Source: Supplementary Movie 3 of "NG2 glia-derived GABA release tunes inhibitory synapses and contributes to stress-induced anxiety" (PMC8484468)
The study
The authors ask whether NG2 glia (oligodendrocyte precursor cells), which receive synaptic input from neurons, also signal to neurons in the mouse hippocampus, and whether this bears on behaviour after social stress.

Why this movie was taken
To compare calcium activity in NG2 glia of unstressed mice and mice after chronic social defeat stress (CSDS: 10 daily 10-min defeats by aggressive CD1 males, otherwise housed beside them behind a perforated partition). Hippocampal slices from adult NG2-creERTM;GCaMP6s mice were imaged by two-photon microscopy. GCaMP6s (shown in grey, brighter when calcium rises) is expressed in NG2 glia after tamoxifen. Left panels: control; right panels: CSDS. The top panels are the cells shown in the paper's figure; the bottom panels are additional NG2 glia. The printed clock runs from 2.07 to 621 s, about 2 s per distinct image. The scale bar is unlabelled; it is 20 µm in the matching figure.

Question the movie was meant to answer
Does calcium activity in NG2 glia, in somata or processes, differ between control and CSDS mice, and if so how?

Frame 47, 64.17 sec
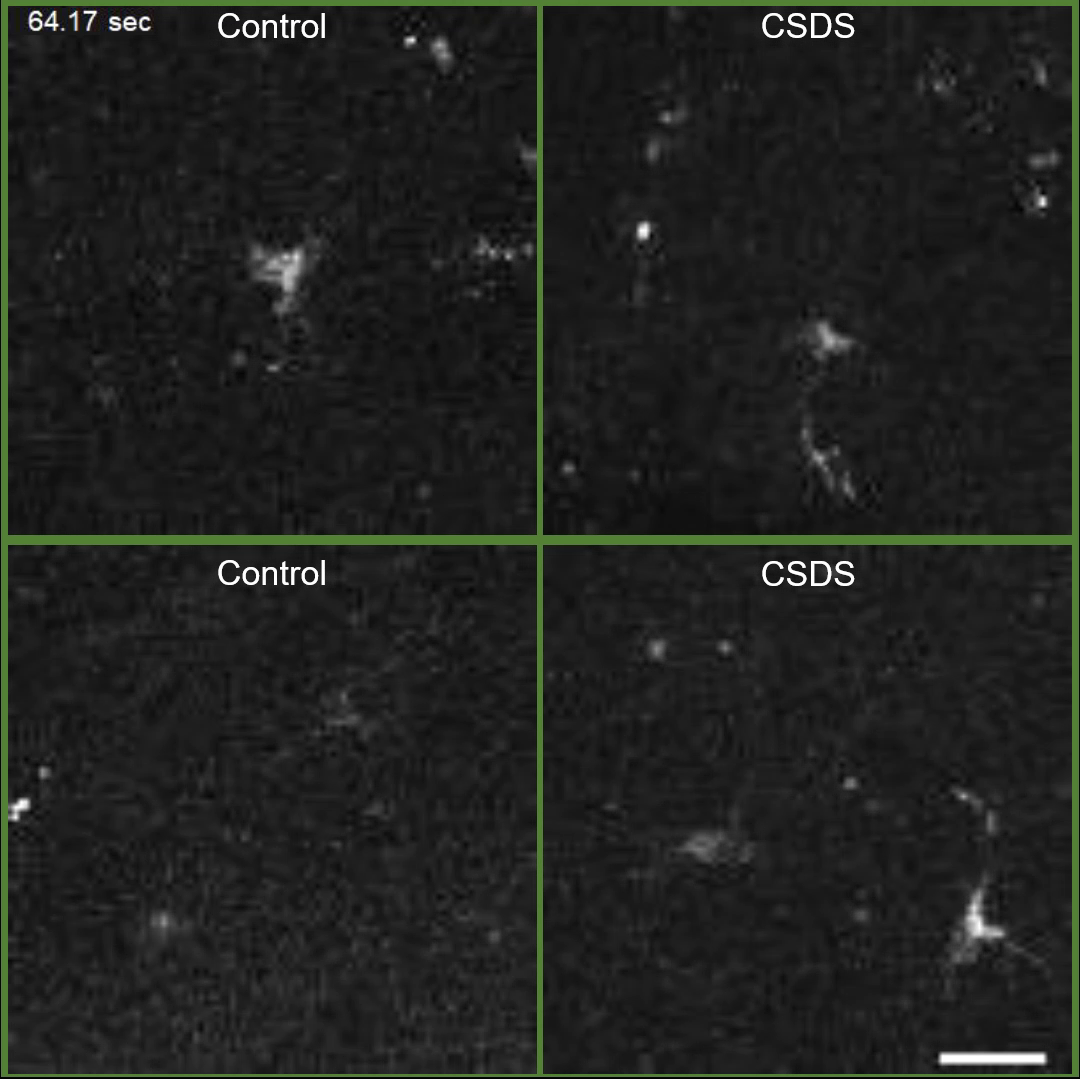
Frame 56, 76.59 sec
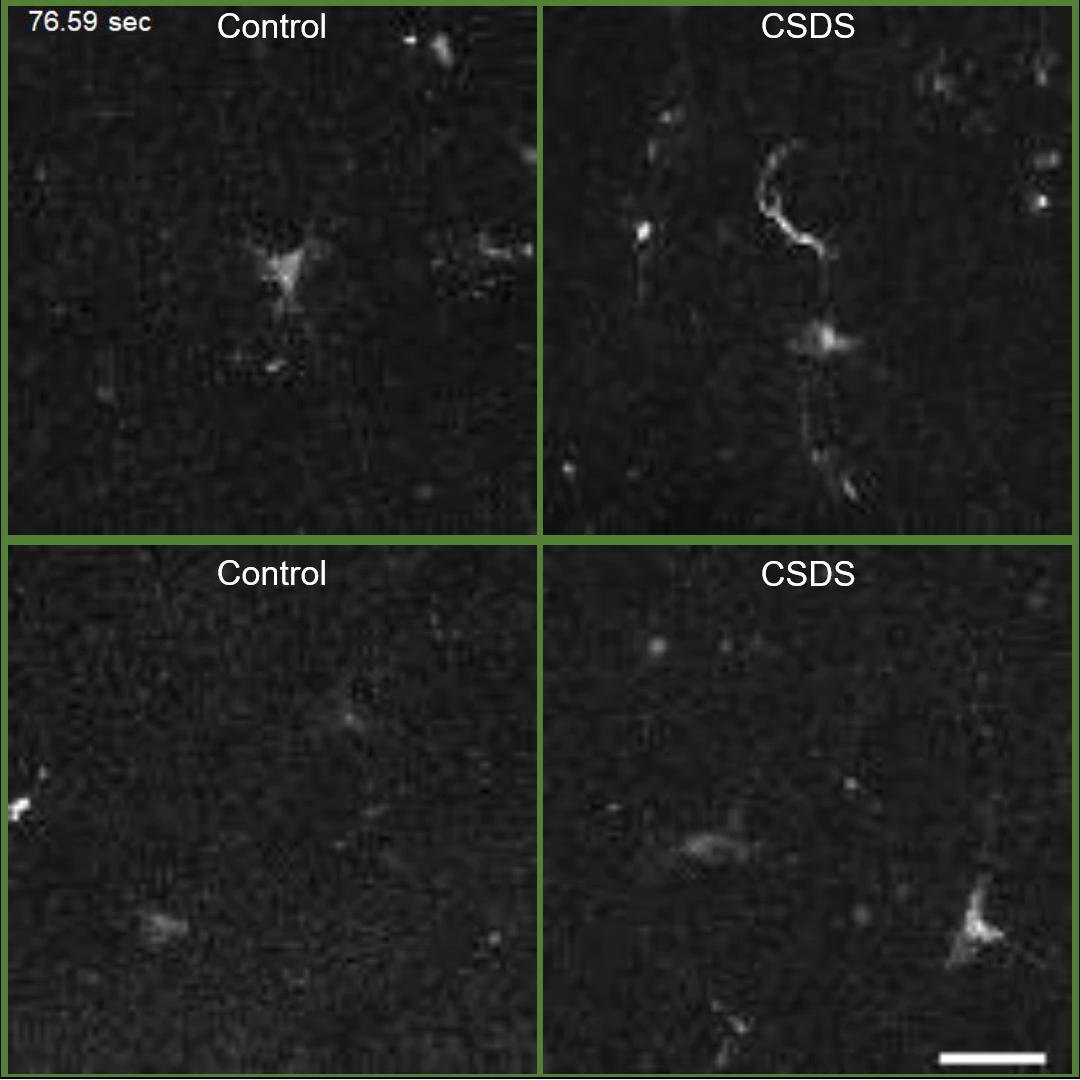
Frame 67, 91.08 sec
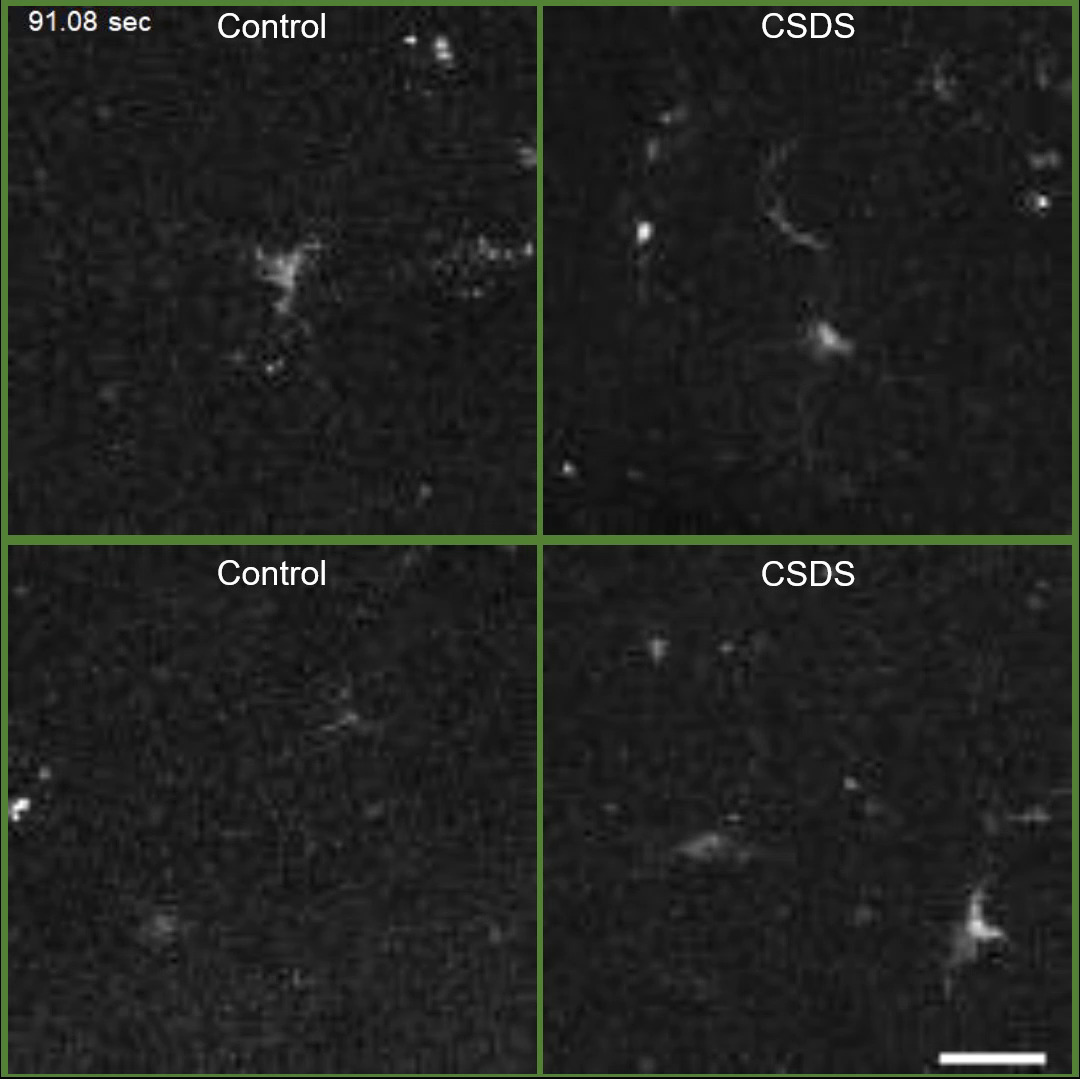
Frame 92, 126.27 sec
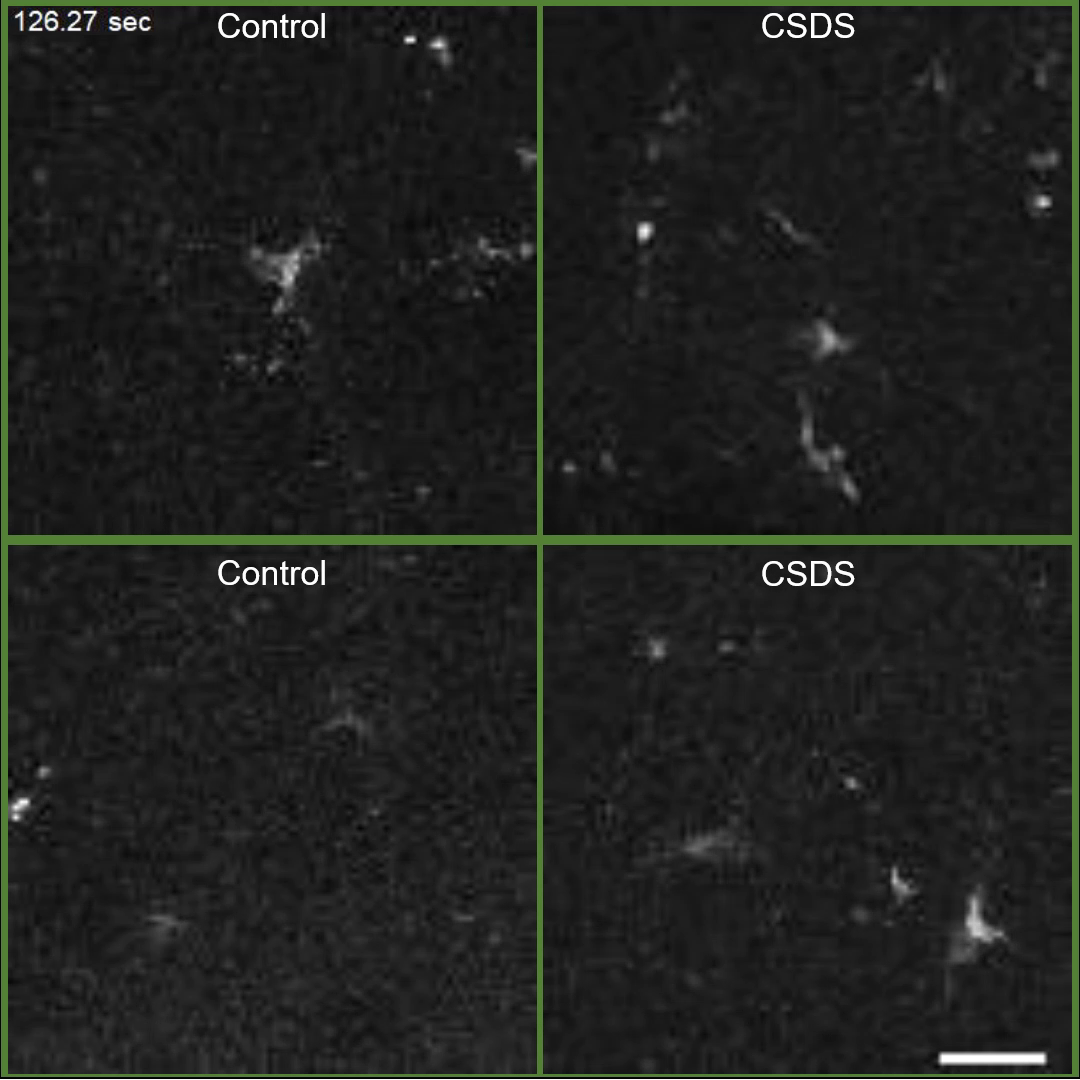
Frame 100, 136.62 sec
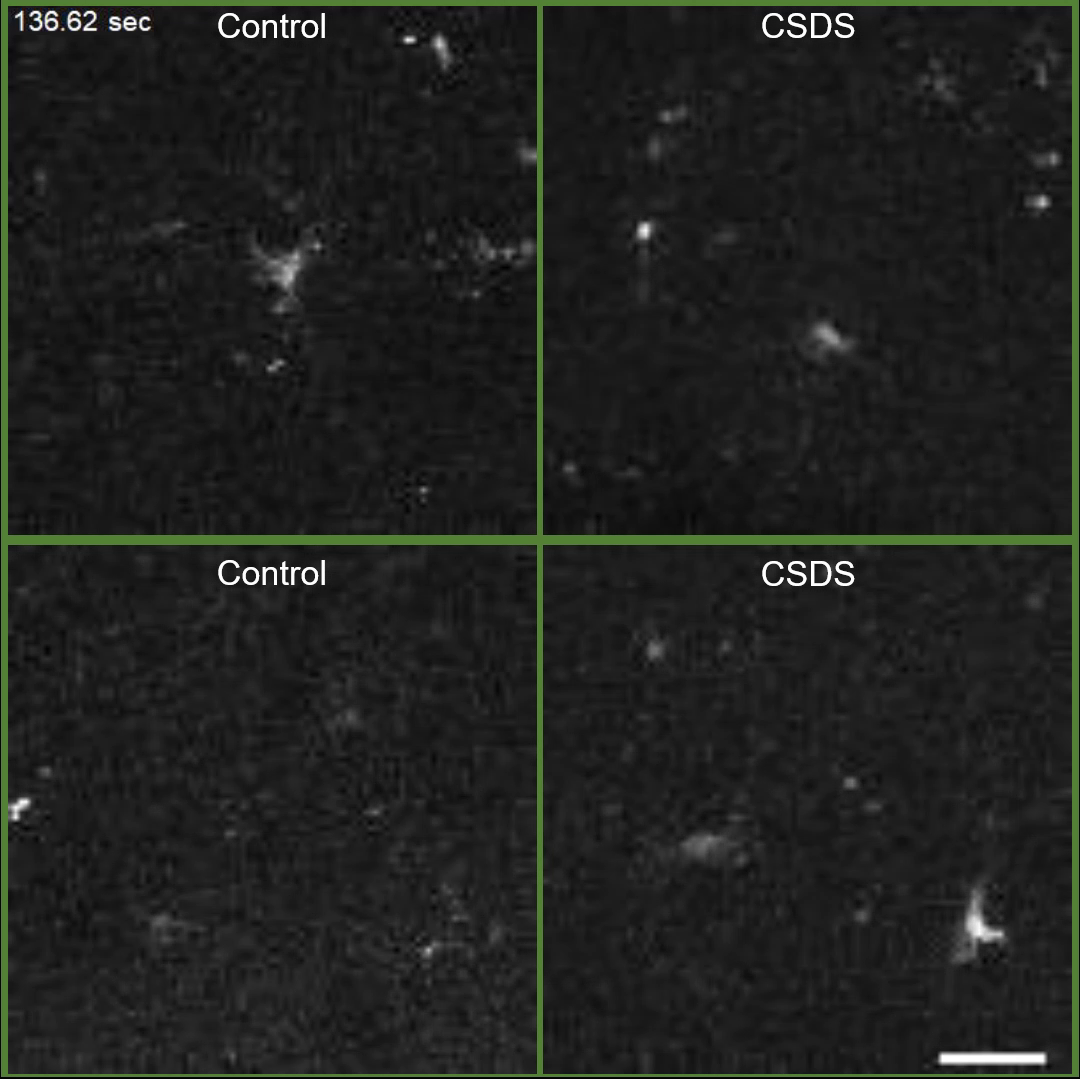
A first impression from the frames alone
Pieces that fired alone earlier seem to be reassembled into the arbor-wide event. Seen: the short oblique segment lit at 64 s overlies the node and its inner side twig; the lateral segment lit at 85-101 s overlies the lateral twig leaving the node; and the process lit near 178 s lies along or very close to the trunk and link. All are part of the tree lit at 387-399 s. Inference: the arbor is built of modules with their own triggers, which usually fire alone and sometimes couple. The large event may reflect lowered thresholds between modules rather than a new kind of signal. The notes treat these as separate events and do not map them onto the later tree.

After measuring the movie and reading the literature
Small calcium flashes foreshadow a branch-wide glial event
In one glial cell from a stressed mouse, three brief local flashes fell on, or mostly on, the branch tree that later lit up in a single larger and longer calcium rise; whether the pieces are true signalling units, and whether stress matters, is untested.

What cannot be shown comes first. Whether these pieces are modules with their own triggers needs repeated events per piece, and each had about one. Whether thresholds fell needs stimulation. Whether stress matters needs control cells with large events, and neither control panel had one. The pattern also did not repeat in the upper CSDS cell: only 1 of 8 earlier nearby events lay inside its largest event, and that one was the same whole branch firing.

What is seen is narrower. NG2 glia carry thin processes in which calcium often rises in short stretches. In one cell, three early events occurred where a tree of branches later lit. The inner twig with the lower node at 64 s, and the lateral twig at 83-97 s, lie wholly on that tree; 1.1% and 1.6% of shifted positions match as well. The third, at 168-182 s, is 68% inside, and 13.6% of shifts do as well, so alone it is not significant. It leaves the main trunk by about 3 µm toward a faint side twig seen during the large event, and it did not light the link to the soma. Tested together, the three fit better than all but 0.11% of shifts. Background boxes were silent and drift was small.

Several findings count against modular reassembly. The 64 s event already joined twig and node. The large event began at 385 s in the upper trunk, which had shown no event above threshold, and the upper-left twig and link had not either. Node, inner twig and beaded side followed at 387 s, the other twigs from 389 s, the link at 402-404 s. Most pieces became 2-7 times brighter and stayed bright longer. The lateral twig's lit stretch matches its resting shape, and later signal crossed its neck without a gap, so shape alone could set that boundary. Upper-trunk signal was slightly raised during two early events, so isolation may be incomplete.

The simplest reading is ordinary local events on one process, later engulfed by a stronger regional rise. Injury or store release could cause that rise; the movie cannot tell.

The paper counts process events but does not map one onto another, and Fig. 6 omits this cell. The nearest paper opened, PMC10709653, already reports OPC microdomains acting independently and occasionally together; PMC5052029 describes local and global NG2-cell signals. What remains new is one hippocampal example with ordered recruitment, a modest single-cell case.

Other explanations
(a) A distinct large signal (store release, injury or photodamage) floods connected cytoplasm. For: starts where nothing fired before; node 7 times brighter; upper trunk half-width 166 s; beaded look. Against injury: pieces recover at different rates and the soma persists. About 35%; compatible with the overlap.
(b) Parallel process or another cell in projection. For: Methods give three z steps over 20 µm, so depth is probably hidden (inference); event 3 runs 3 µm off the trunk. Against: joint shift test and the faint twig. About 10% for events 1-2, 30% for event 3.
(c) Isolation only apparent because resting GCaMP is dim. For: upper-trunk mean raised at 62-75 and 83-104 s (top 4% of windows). About 30%.
(d) Noise, drift, encoding: <2%.

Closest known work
PMC10709653 (opened, passages) is nearest: in cortical OPCs, in awake mice and slices, neighbouring calcium microdomains change independently "but can also occasionally be activated alongside several other" ones. Same: local units, sometimes together. Left as new: one hippocampal example with sequential recruitment into an event lasting tens of seconds, not found in the passages read. PMC5052029 (opened, passages): hippocampal NG2 cells have local dendritic and global voltage-gated calcium signals, with A-type channels raising the threshold; differs in being evoked and fast. PMC11089000 (abstract only): conditional spread from astrocyte processes to soma. PMC7438061, PMC13318057 (openings only): spontaneous local transients in cultured and modelled OPCs.

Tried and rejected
Noise, drift and repeated frames as causes. Event 3 as a run along the whole trunk and link. A 126 s spur lies off the tree, overlap 0. Replication failed: controls 0 of 2 testable, upper CSDS 1 of 8; that cell's 64/126 s lower process overlaps its 329-391 s branch by only 0.21-0.30, although the later branch repeats four times (0.77-0.95) and part of it is lit at 499 s (0.67-0.71 inside). Piece-to-piece correlations cannot define modules: before 352 s there is about one event per piece, after 500 s shared decay dominates. A one-image beaded-side rise at 103 s (z 7.9) was not used. Not run because data are missing: structural overlay, single-plane imaging, repeated events per piece, pharmacology.

